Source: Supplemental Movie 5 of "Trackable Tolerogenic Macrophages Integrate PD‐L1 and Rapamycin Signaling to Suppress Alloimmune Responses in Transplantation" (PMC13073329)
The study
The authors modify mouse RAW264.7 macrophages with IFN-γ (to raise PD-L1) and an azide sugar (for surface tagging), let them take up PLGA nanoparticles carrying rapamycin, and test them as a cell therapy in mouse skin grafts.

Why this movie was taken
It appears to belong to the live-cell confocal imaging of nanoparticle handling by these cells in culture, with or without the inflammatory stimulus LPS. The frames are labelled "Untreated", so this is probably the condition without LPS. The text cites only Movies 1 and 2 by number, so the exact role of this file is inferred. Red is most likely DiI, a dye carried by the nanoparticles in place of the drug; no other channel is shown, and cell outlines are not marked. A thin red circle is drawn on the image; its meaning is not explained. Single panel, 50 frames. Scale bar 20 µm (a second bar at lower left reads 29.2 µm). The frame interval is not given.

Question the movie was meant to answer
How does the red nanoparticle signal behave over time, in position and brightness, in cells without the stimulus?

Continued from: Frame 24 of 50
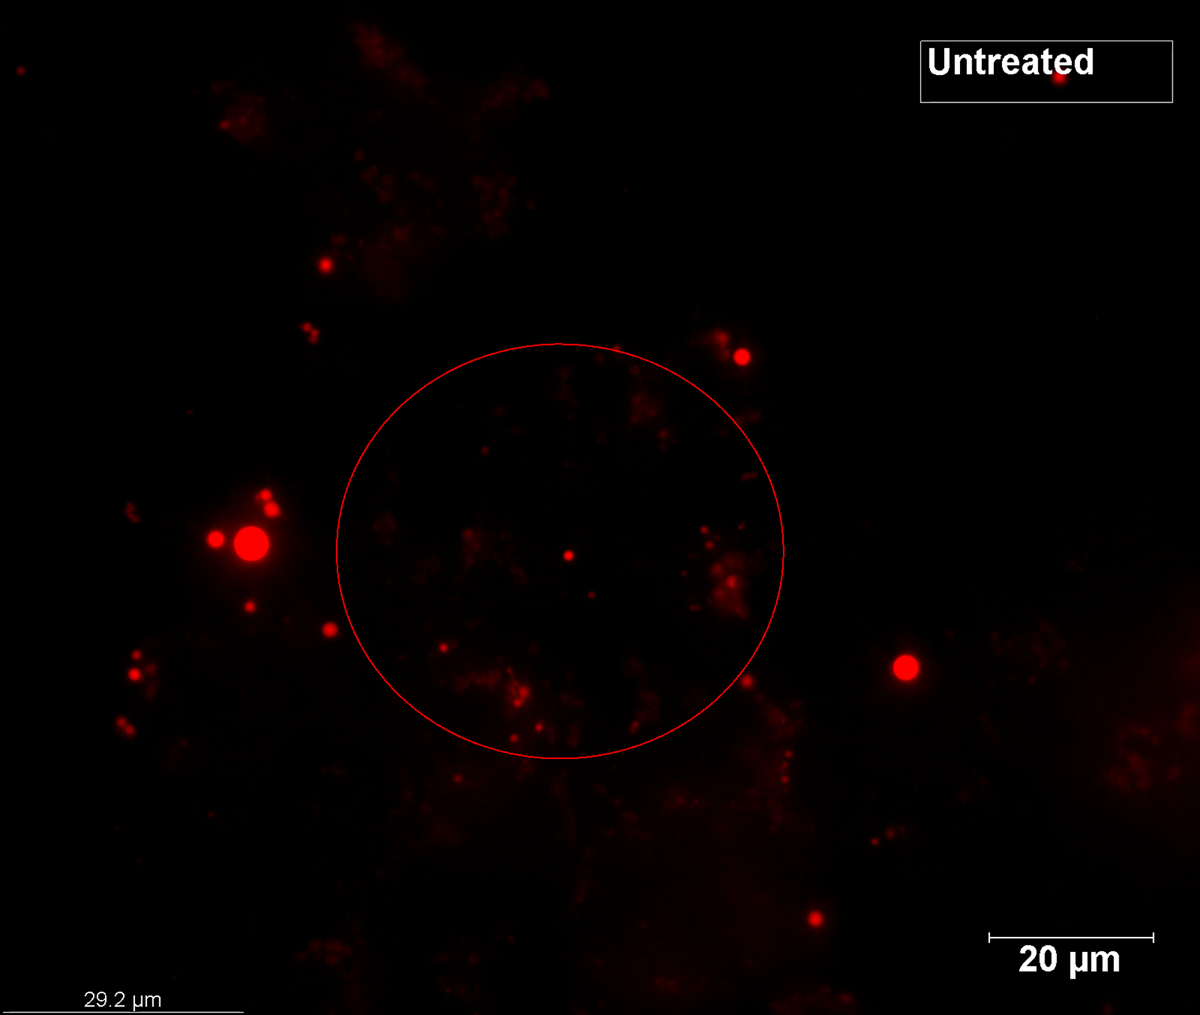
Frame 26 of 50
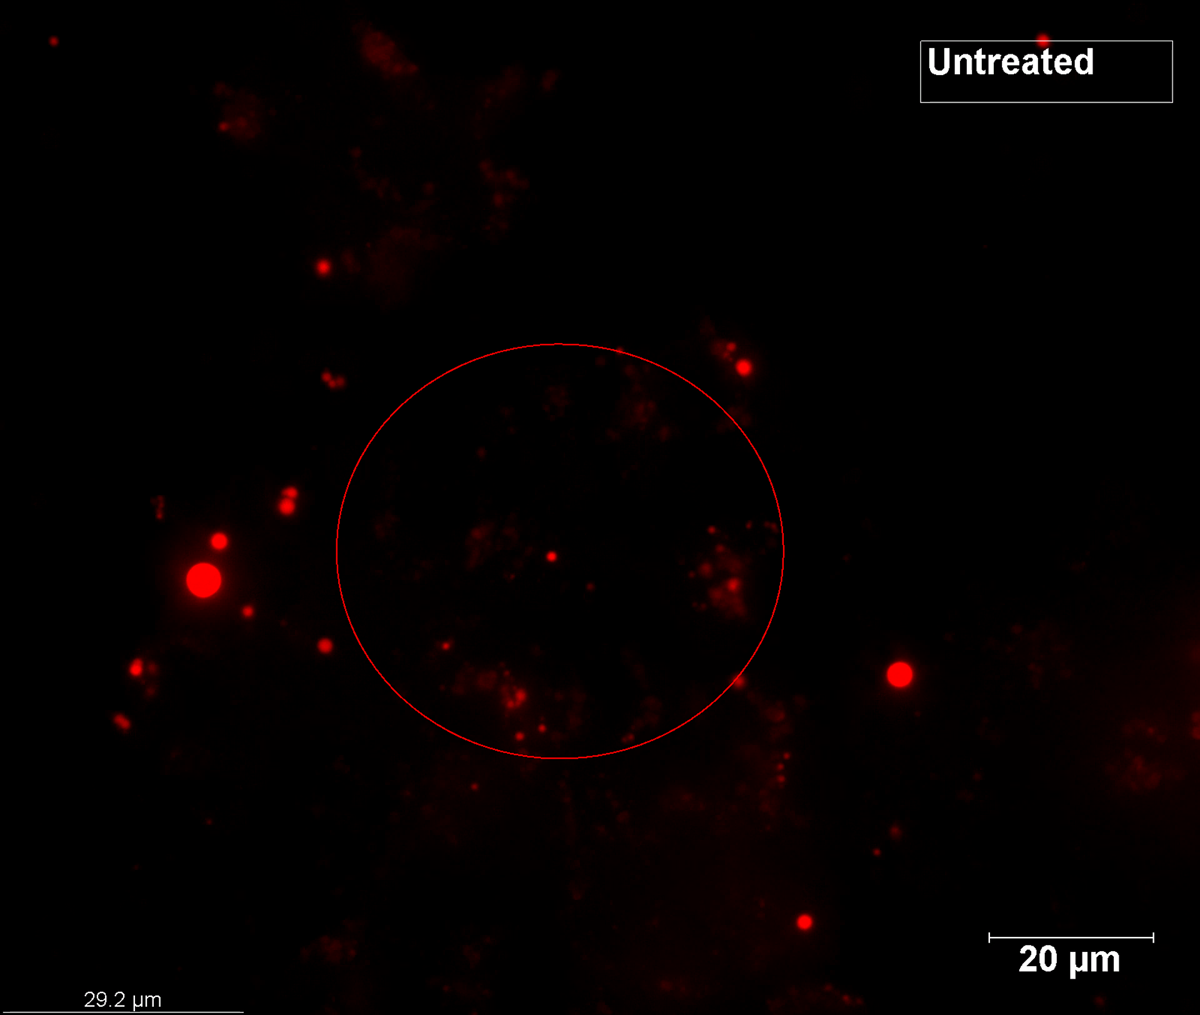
The upper group's spreading macrophage pushes its margin forward again, and the weakly labelled body near its front rides about 2 µm outward with it. Cell spreading moves this cargo without releasing it, whereas the loose PLGA outside still collides, or nearly so, without clumping.

The largest sphere takes two steps, about 3.5 then 5 µm, almost at right angles, skirting its stationary neighbour at a centre spacing of roughly 5 µm. The changing direction suits Brownian motion. A small body comes up against it midway, then separates again. The doublet drifts away and turns as a unit, and the triplet travels about 7 µm, going from bent to nearly straight and back to bent. The second-largest rests near the elongated cell's margin, moving only about 1 µm.

The punctum near the circle's centre shifts about 2 µm as the cell beside it draws back and changes shape. It lies at the junction of two cells, so movement of the cell margin explains this at least as well as vesicle transport. The bright body on the spread cell at the circle's edge dims, probably by defocus. Elsewhere puncta regroup locally without general loss, so release remains unsupported.

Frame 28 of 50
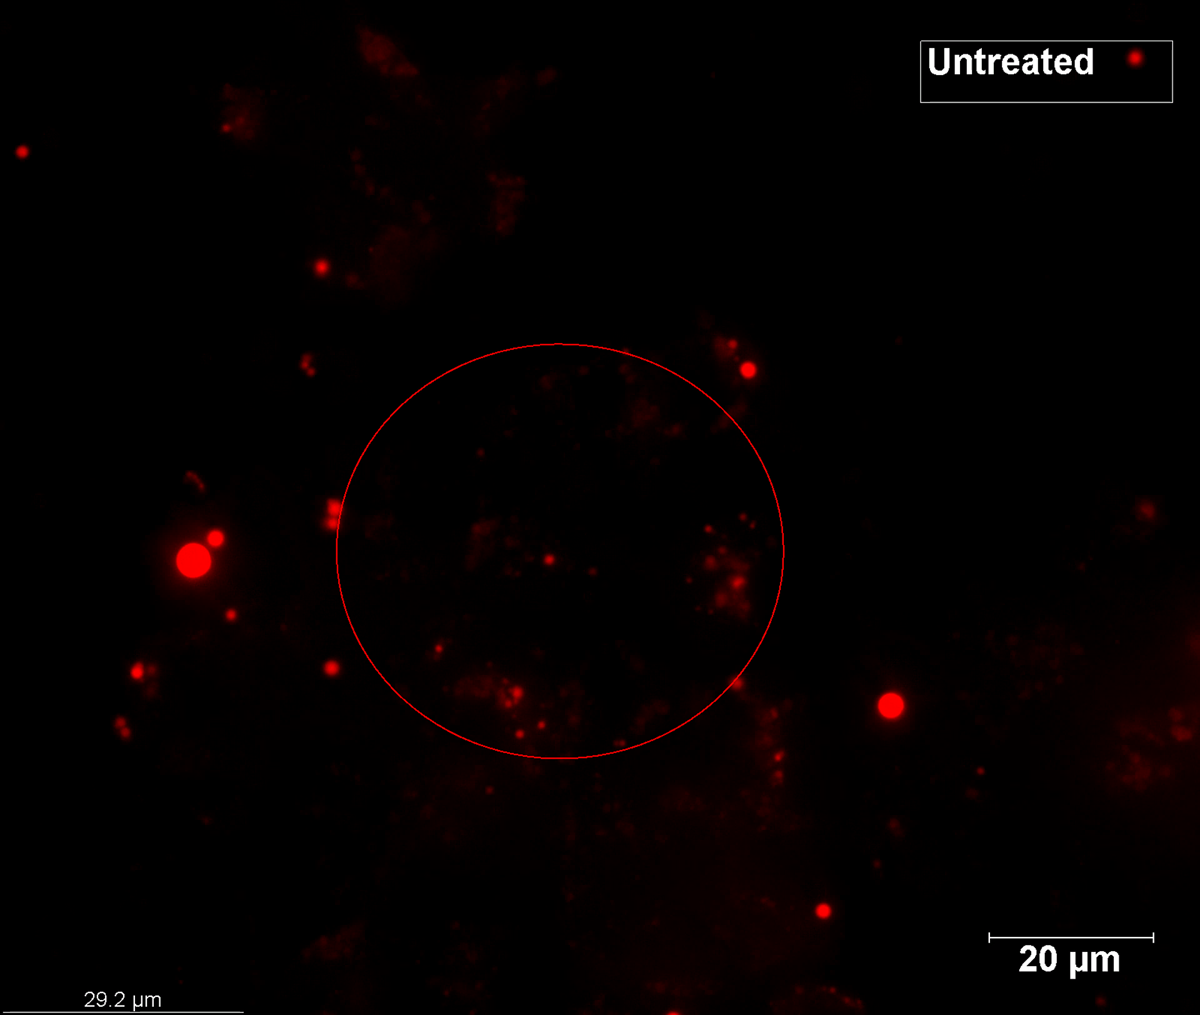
The second-largest body returns to the spot where it had parked earlier in the cell-free gap: it moves about 2 µm and then 3 µm roughly at right angles and comes to rest within about 0.3 µm of that former position. Returning so precisely by chance seems unlikely, so a sticky patch on the dish or a fine, unseen tether may draw or hold it there. Which one cannot be told.

The largest sphere closes on its nearly stationary neighbour, with centre spacing falling from about 5 to 3.7 µm. That is near contact, but bonding would require them to move together afterwards. The doublet travels about 5 µm, then barely 1 µm, staying paired. The triplet reorients while reversing its sideways drift, and a faint elongated chain swings from upright to nearly flat to oblique, probably another bonded cluster tumbling. A blurred body appears beyond the circle, more likely entering focus or drifting in than forming there.

The macrophages keep their cargo and change little. The elongated cell's nuclei creep about half a micrometre outward while its vesicles stay behind them, and the upper group's front hardly moves. There is no general DiI loss.

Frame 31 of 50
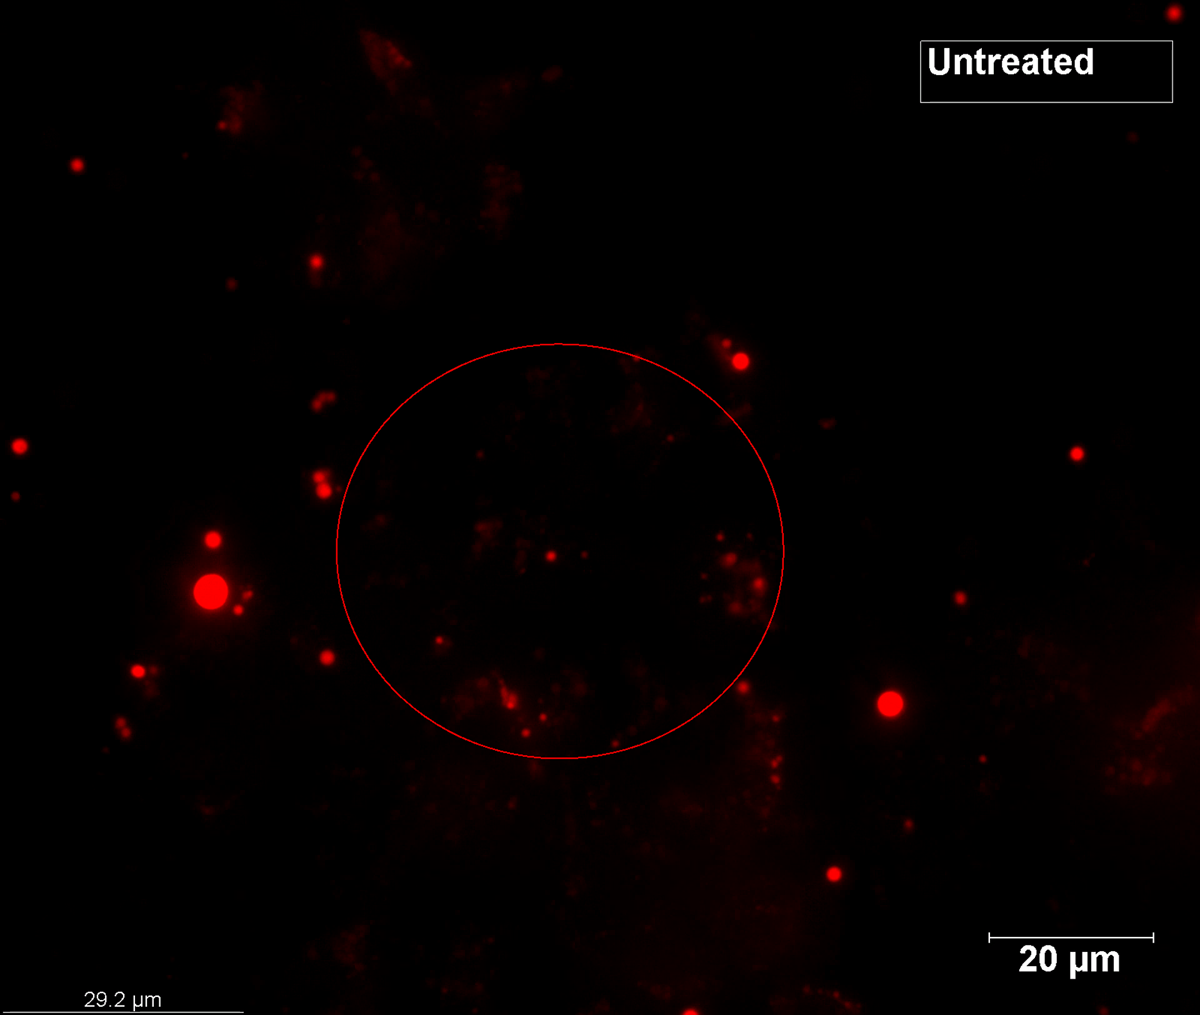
The elongated macrophage, or joined pair, at the circle's far side speeds up. Its nuclei move about 1.5 µm outward and two bright DiI puncta behind them shift about 2 µm the same way, mostly in the last frame. Several vesicles moving with the nuclei points to translocation of the whole cell body rather than separate motor-driven runs. The puncta lie between the nuclei and the thinned, trailing end, not at an advancing edge. The lower cells stay in place.

The loose PLGA again fails to clump. The largest sphere holds near its bright neighbour for one frame, under 4 µm centre to centre, then backs away to about 6 µm while the neighbour stays put, so their close approach was not bonding. The doublet and triplet still tumble as units. The second-largest stays within about 0.2 µm of its parking spot, as if attached again. The blurred body beyond the circle probably sharpens as it travels about 10 µm in two frames, then turns, which favours entry into focus. Another body enters opposite.

Elsewhere the macrophages' vesicles change texture and haziness without clear general DiI loss, so release remains unsupported.

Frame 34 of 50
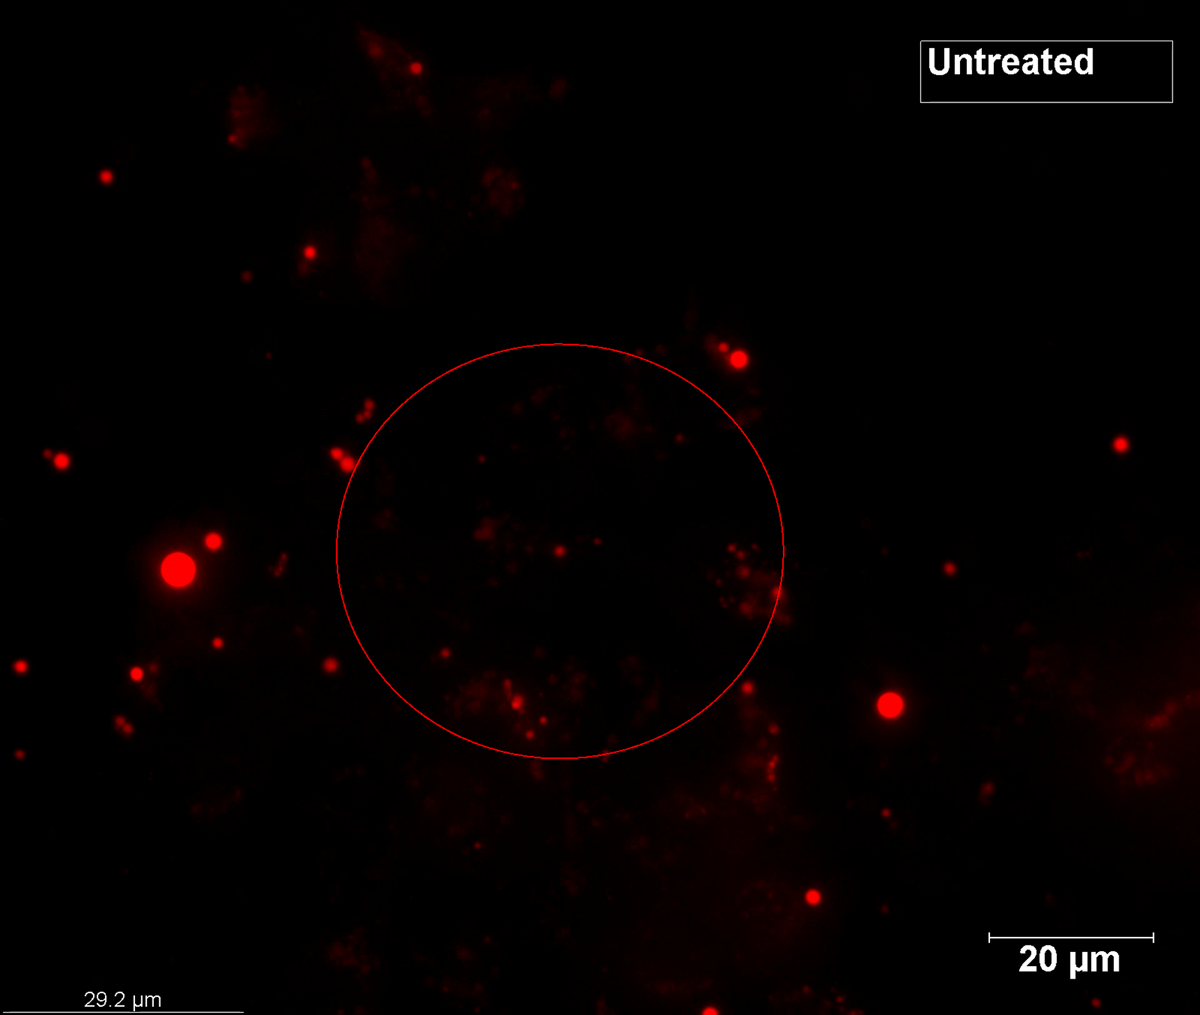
The elongated macrophage pulls away from the circle with its vesicles in tow. Its nuclei move nearly 3 µm outward and several DiI puncta behind them move about 2–3 µm the same way over three frames. The lower cells and central punctum move less and the second-largest body stays parked, so stage drift is not the cause. Nuclei and cargo moving together show translocation of the cell body; the vesicle-filled end is its rear, now drawn into a taper. The smallest puncta there move less and are beginning to trail.

In the upper group, one punctum within the spindle-shaped cell sharpens and brightens over two frames as haze gives way to discrete spots, more likely through entry into focus than dye gain. The flattened neighbour has pulled its front into a pointed process.

The loose PLGA still diffuses. The largest sphere travels about 5 µm past its stationary neighbour, staying 5.5–7 µm from it without bonding. Two small bodies beside it part, one becoming a faint tumbling chain. The doublet and triplet stay intact, and the isolated body makes one step of about 6 µm, then nearly stops. General DiI loss remains unsupported.

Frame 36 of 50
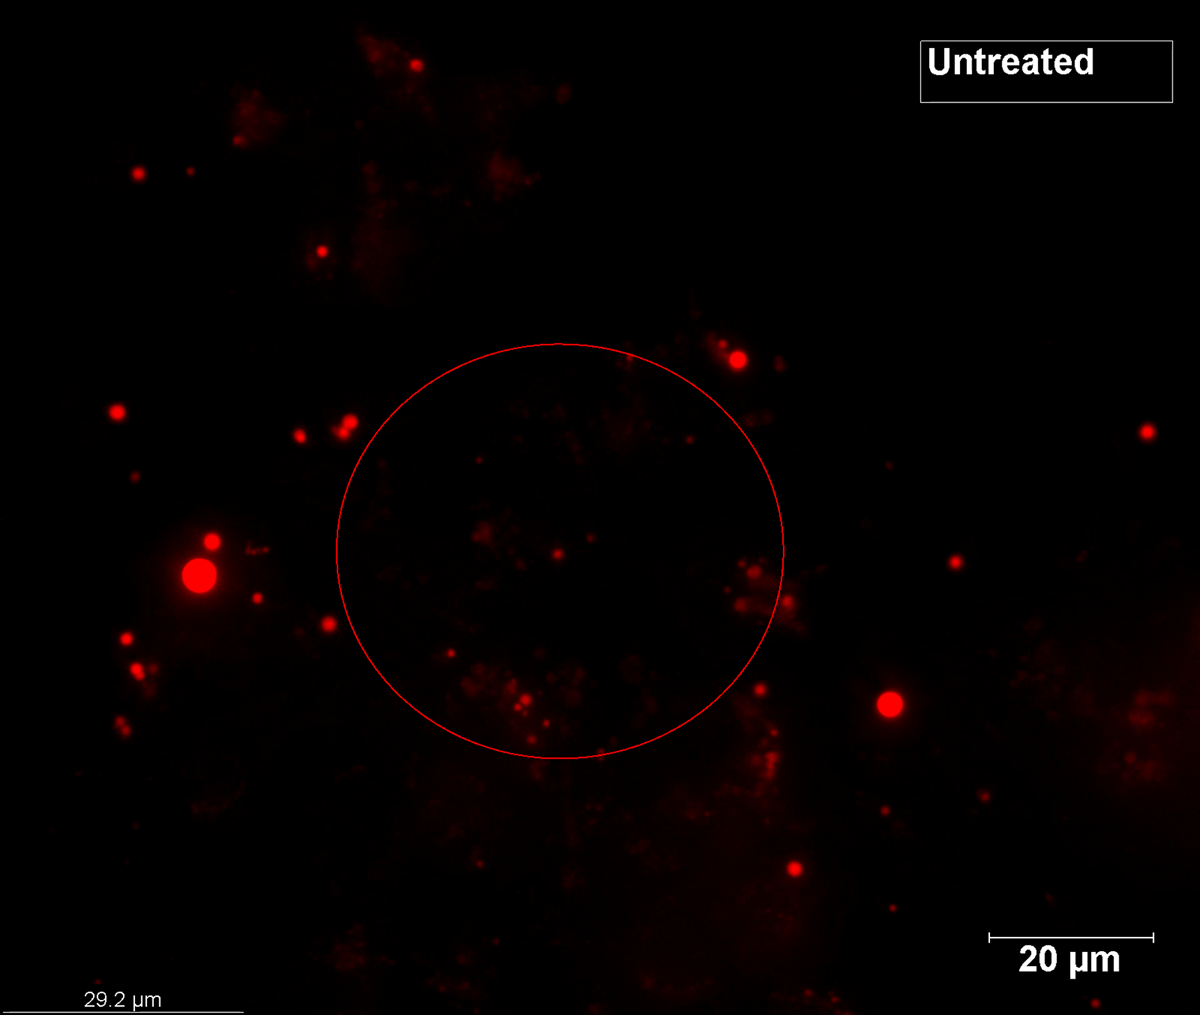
The elongated macrophage keeps moving away from the circle: its nuclei advance about 1.7 µm, and several DiI puncta behind them shift about 1.5–2 µm outward while the second-largest body stays parked and the central punctum hardly moves. Nuclei and cargo moving in step support whole-cell translocation over local vesicle rearrangement. A row of small particles remains in the tapering rear, as expected if that end is still attached to the dish.

Among the loose PLGA, the largest sphere makes two steps of about 2.5 µm in sharply different directions, so its distance from the stationary neighbour goes from about 5.5 to 7 to 4.2 µm. Another close pair parts from about 2 to 8 µm, again showing contact without bonding. The triplet and doublet pass close together, then separate; the compact spot is probably the triplet end-on, but their identities are uncertain after the crossing.

Several upper patches look hazier, one around puncta that remain visible. The transmitted-light view shows those cells still intact and holding their granules, so defocus or vesicle rearrangement is likelier than DiI release.

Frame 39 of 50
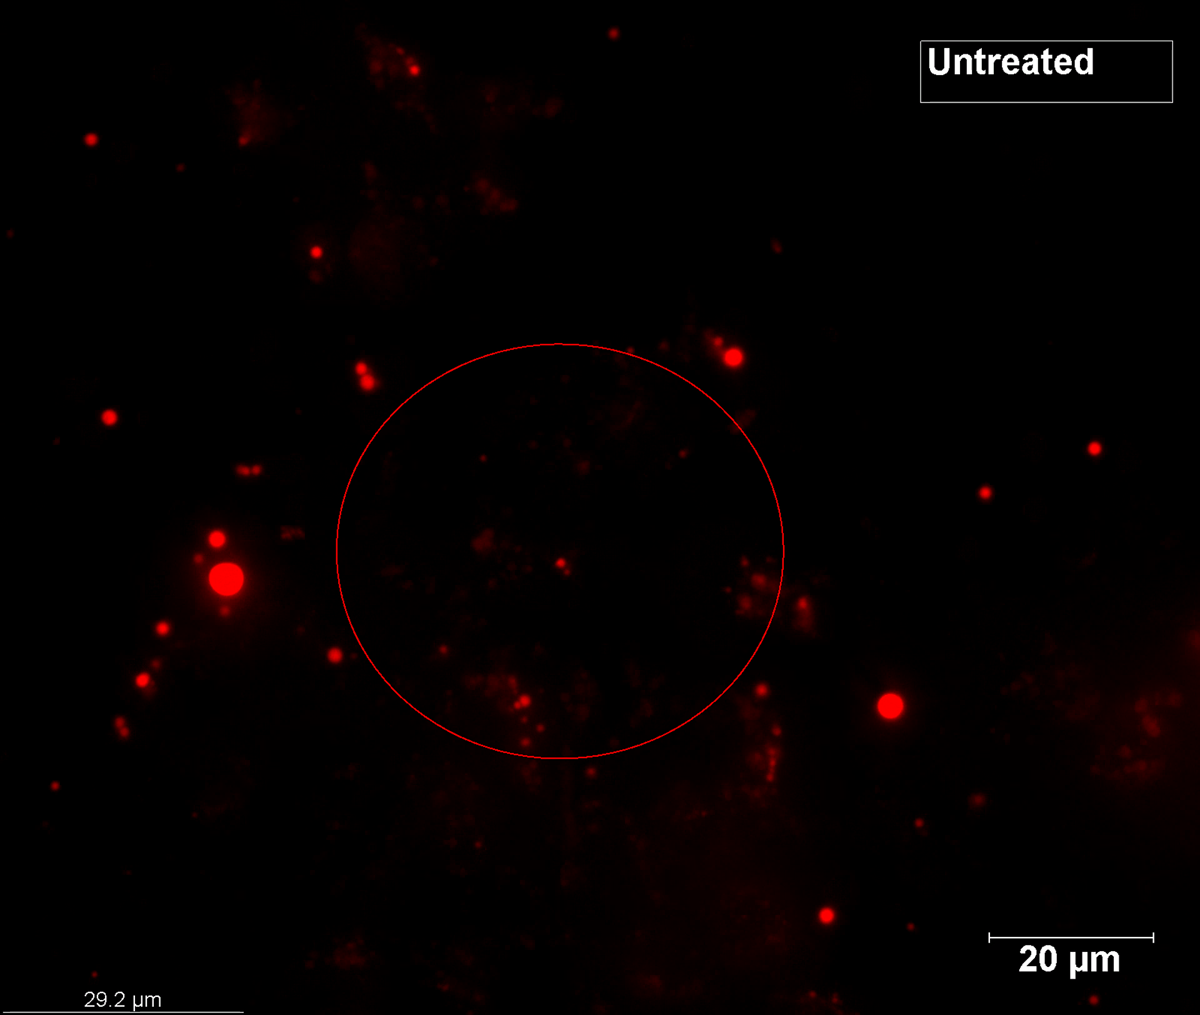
The elongated macrophage slows and its cargo strings out behind it. Its nuclei move just over 1 µm outward, and the bright punctum nearest them moves about 1.8 µm, mostly in the first two frames, while vesicles farther back shift by about 1 µm or less. Those nearest the nuclei follow the cell body; those in the tapered rear lag. Stretching of that rear explains this without needing separate transport of one vesicle, though a motor-driven run is not excluded.

In the upper group, the flattened cell narrows and its large, weakly labelled body moves about 3 µm sideways with it. Near the circle's centre, a faint punctum closes on the one at the cell margin from about 4.5 to 1 µm, perhaps two vesicles meeting or only overlapping in projection.

The loose PLGA again touches without bonding: the largest sphere comes within about 3.5 µm of its neighbour, then separates to 5 µm. The compact spot opens into three beads, confirming the triplet was end-on. The second-largest has not moved since frame 28, so attachment at its parking spot is likely. Haze in the upper patches resolves into puncta again, favouring refocus or vesicle rearrangement over DiI release.

